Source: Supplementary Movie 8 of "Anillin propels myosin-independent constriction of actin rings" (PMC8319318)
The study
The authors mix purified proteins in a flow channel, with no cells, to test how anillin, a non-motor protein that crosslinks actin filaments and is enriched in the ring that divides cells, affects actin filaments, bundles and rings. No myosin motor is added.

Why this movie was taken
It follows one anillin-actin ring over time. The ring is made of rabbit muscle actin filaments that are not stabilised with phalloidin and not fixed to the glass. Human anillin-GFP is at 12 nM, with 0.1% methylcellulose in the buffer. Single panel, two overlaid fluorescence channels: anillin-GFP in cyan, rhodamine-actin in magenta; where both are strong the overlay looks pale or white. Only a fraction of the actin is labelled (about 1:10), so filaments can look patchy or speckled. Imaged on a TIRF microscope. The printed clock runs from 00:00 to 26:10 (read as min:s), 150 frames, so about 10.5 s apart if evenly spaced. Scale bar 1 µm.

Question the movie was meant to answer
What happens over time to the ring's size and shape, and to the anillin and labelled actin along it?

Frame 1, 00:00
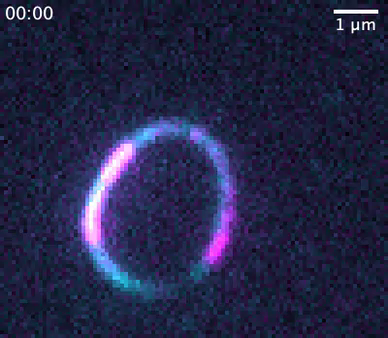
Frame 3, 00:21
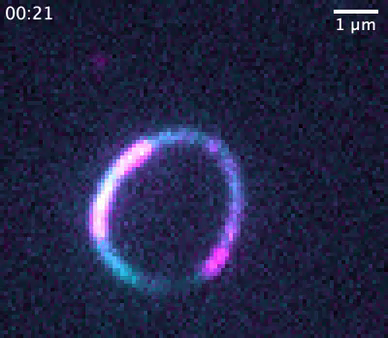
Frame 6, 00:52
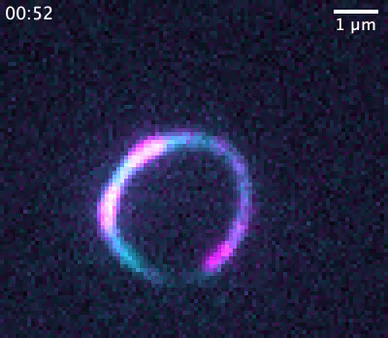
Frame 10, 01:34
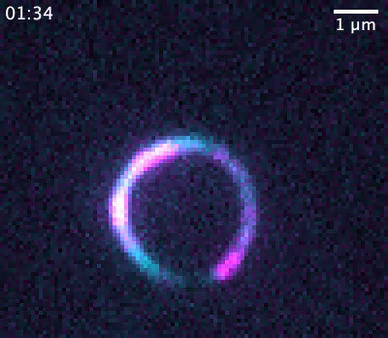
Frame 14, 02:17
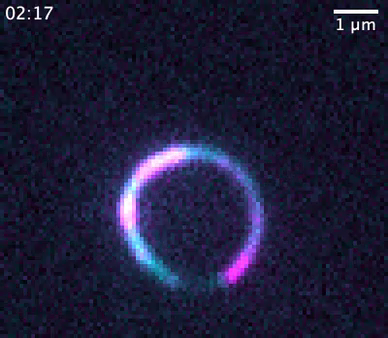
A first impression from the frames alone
Contraction moves from joint to joint instead of spreading evenly. Frames: in the first 2 to 3 minutes the labelled spot closes from about 1.6 to 0.8 µm from the arc. From about 02:30 to 14:00 nearly all loss is at the thin stretch, where the actin-rich segment nears the arc while staying 0.8 to 0.9 µm long. Around 19:20 to 20:00 a small last loss coincides with filling of the arc's waist. Pieces that keep their length while converging support sliding. Inference: the least crosslinked joint may slide first and then lock as crosslinks build up, so a ring's initial gaps would set its rate and final size. Loss of unlabelled subunits could mimic part of this.

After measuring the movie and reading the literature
Actin ring shrinks mainly at two filament junctions
In the one motor-free ring filmed (1 of 1), shrinkage is concentrated at two places where filaments appear to slide further over each other, first at both and then almost only at one, while the stretches between keep most of their length; the paper already plots this sliding.

Two tests are missing or came out undecided, so they come first. No other movie contains a ring (0 of 3 opened), so everything here rests on one ring. And the perimeter curve does not clearly show separate junctions: two exponentials beat one over the first 14 minutes but not over the whole movie.

Within this ring, shrinkage is uneven. I unwrapped the circumference in both channels and followed labelled landmarks. Over 14 minutes the ring lost 3.35 µm, about a third. The labelled lower-right segment and the bright arc lost about a tenth or less, the dim right limb about a sixth. The stretch between arc and segment fell from 2.9 to 0.6 µm; the joint between small spot and arc fell from 1.5 to 0.7 µm in four minutes, then partly reopened.

Sliding fits better than end loss. Anillin-dense material advances to the labelled segment and 0.7-1.3 µm past its edge, depending on the threshold, while that segment keeps its actin signal. That it marks a sliding, unlabelled filament end is inferred; anillin binding or spreading could mimic part. Total actin falls by about a fifth, so disassembly may help.

Three parts of the first reading are weaker. Contraction does not simply pass from joint to joint: while the first joint gave just over half of the early loss, the dark gap also closed by 0.5 µm, and the bright arc slid as a unit. Two junctions closing in parallel, with time constants near 1.5 and 10 minutes, describe this better. The third event fails: the waist fills near 20 minutes without a perimeter step, had filled and reopened before, and the ring was moving. Third, anillin density does not predict the closing rate across five segments (Spearman 0.10). Much of the late brightening is two single-frame jumps at frames 41 and 89 that lift background and actin too; once corrected, total anillin is nearly flat. What makes a joint stop is untested.

The paper covers most of this. Fig. 4d is the circumference kymograph of this very ring, with relative sliding in its legend. Fig. 1l-n shows two filaments keeping their lengths while their overlap grows and slows. The text ties variation between rings to initial overlaps and filament number, and slowing to friction and bending. The nearest other paper opened, on DNA nanotube rings, treats the bundle as a whole in the passages read. What remains is the share and timing of each junction in one ring. Circumference kymographs of the authors' other rings would test it.

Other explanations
1) Pure end loss: about 0.07 as sole cause. For: filaments are unstabilised, stabilised rings constrict more slowly, arc actin falls slowly. Against: A conserved and overrun by dense anillin. A contribution is likely and not excluded.
2) Least anillin-rich joint first, then locking: about 0.07. Tested across 5 segments of this ring: early anillin 18 (dark-gap minimum), 39, 56, 73 (joint 1), 138 against early fractional closing 0.23, 0.05, 0.03, 0.51, 0.06; Spearman 0.10, p = 0.87. Five segments cannot exclude a weak link. Total anillin does not build up after step correction; whether local densification stops a joint is untested.
3) Uniform shrinkage: excluded in this ring, below 0.02.
4) Tilt, focus or tracing artefact: about 0.03 for the main result, also visible in the authors' kymograph; about 0.6 for the waist event.
5) Parallel closing with different time constants, rather than a strict sequence: favoured, about 0.75; the intervals 1.3-1.8 and 8.5-14.5 min do not overlap.

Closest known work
PMC8319318 (source, opened): same ring and sliding in Fig. 4d, pairwise length-preserving sliding in Fig. 1l-n. Left as new: only the share and timing of each junction in this one ring.
PMC10940629 (opened in passages): nearest other paper opened. Motor-free DNA nanotube rings contract under crosslinkers or crowding; theory treats overlap and crosslinker entropy for the whole bundle. Passages read give no junction-by-junction measurement.
PMC6200392 (abstract only): PRC1/Kif4A microtubule sliding that stalls into a stable overlap; a motor and a single pair.
PMC6063732 (abstract only): C. elegans ring constriction per unit length; myosin present, no resolved junctions.

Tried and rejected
First kymograph anchor failed in six late frames; replaced by steepest edge. The first arc-edge tracker jumped from tail to arc near 8 min; replaced by a fixed fraction of arc brightness, so only a check values are used for the arc and joint 2. Rejected: uniform strain; anillin-poorest joint first; overall anillin build-up; a final perimeter loss at the waist. Undecided: two-exponential perimeter. Exponential fits to the dark gap and right limb gave no usable time constant; a fit of small spot to tail end gave 0.35 min with an early plateau, which shows that results depend on the landmarks chosen. Searches found no other junction-resolved motor-free actin ring.

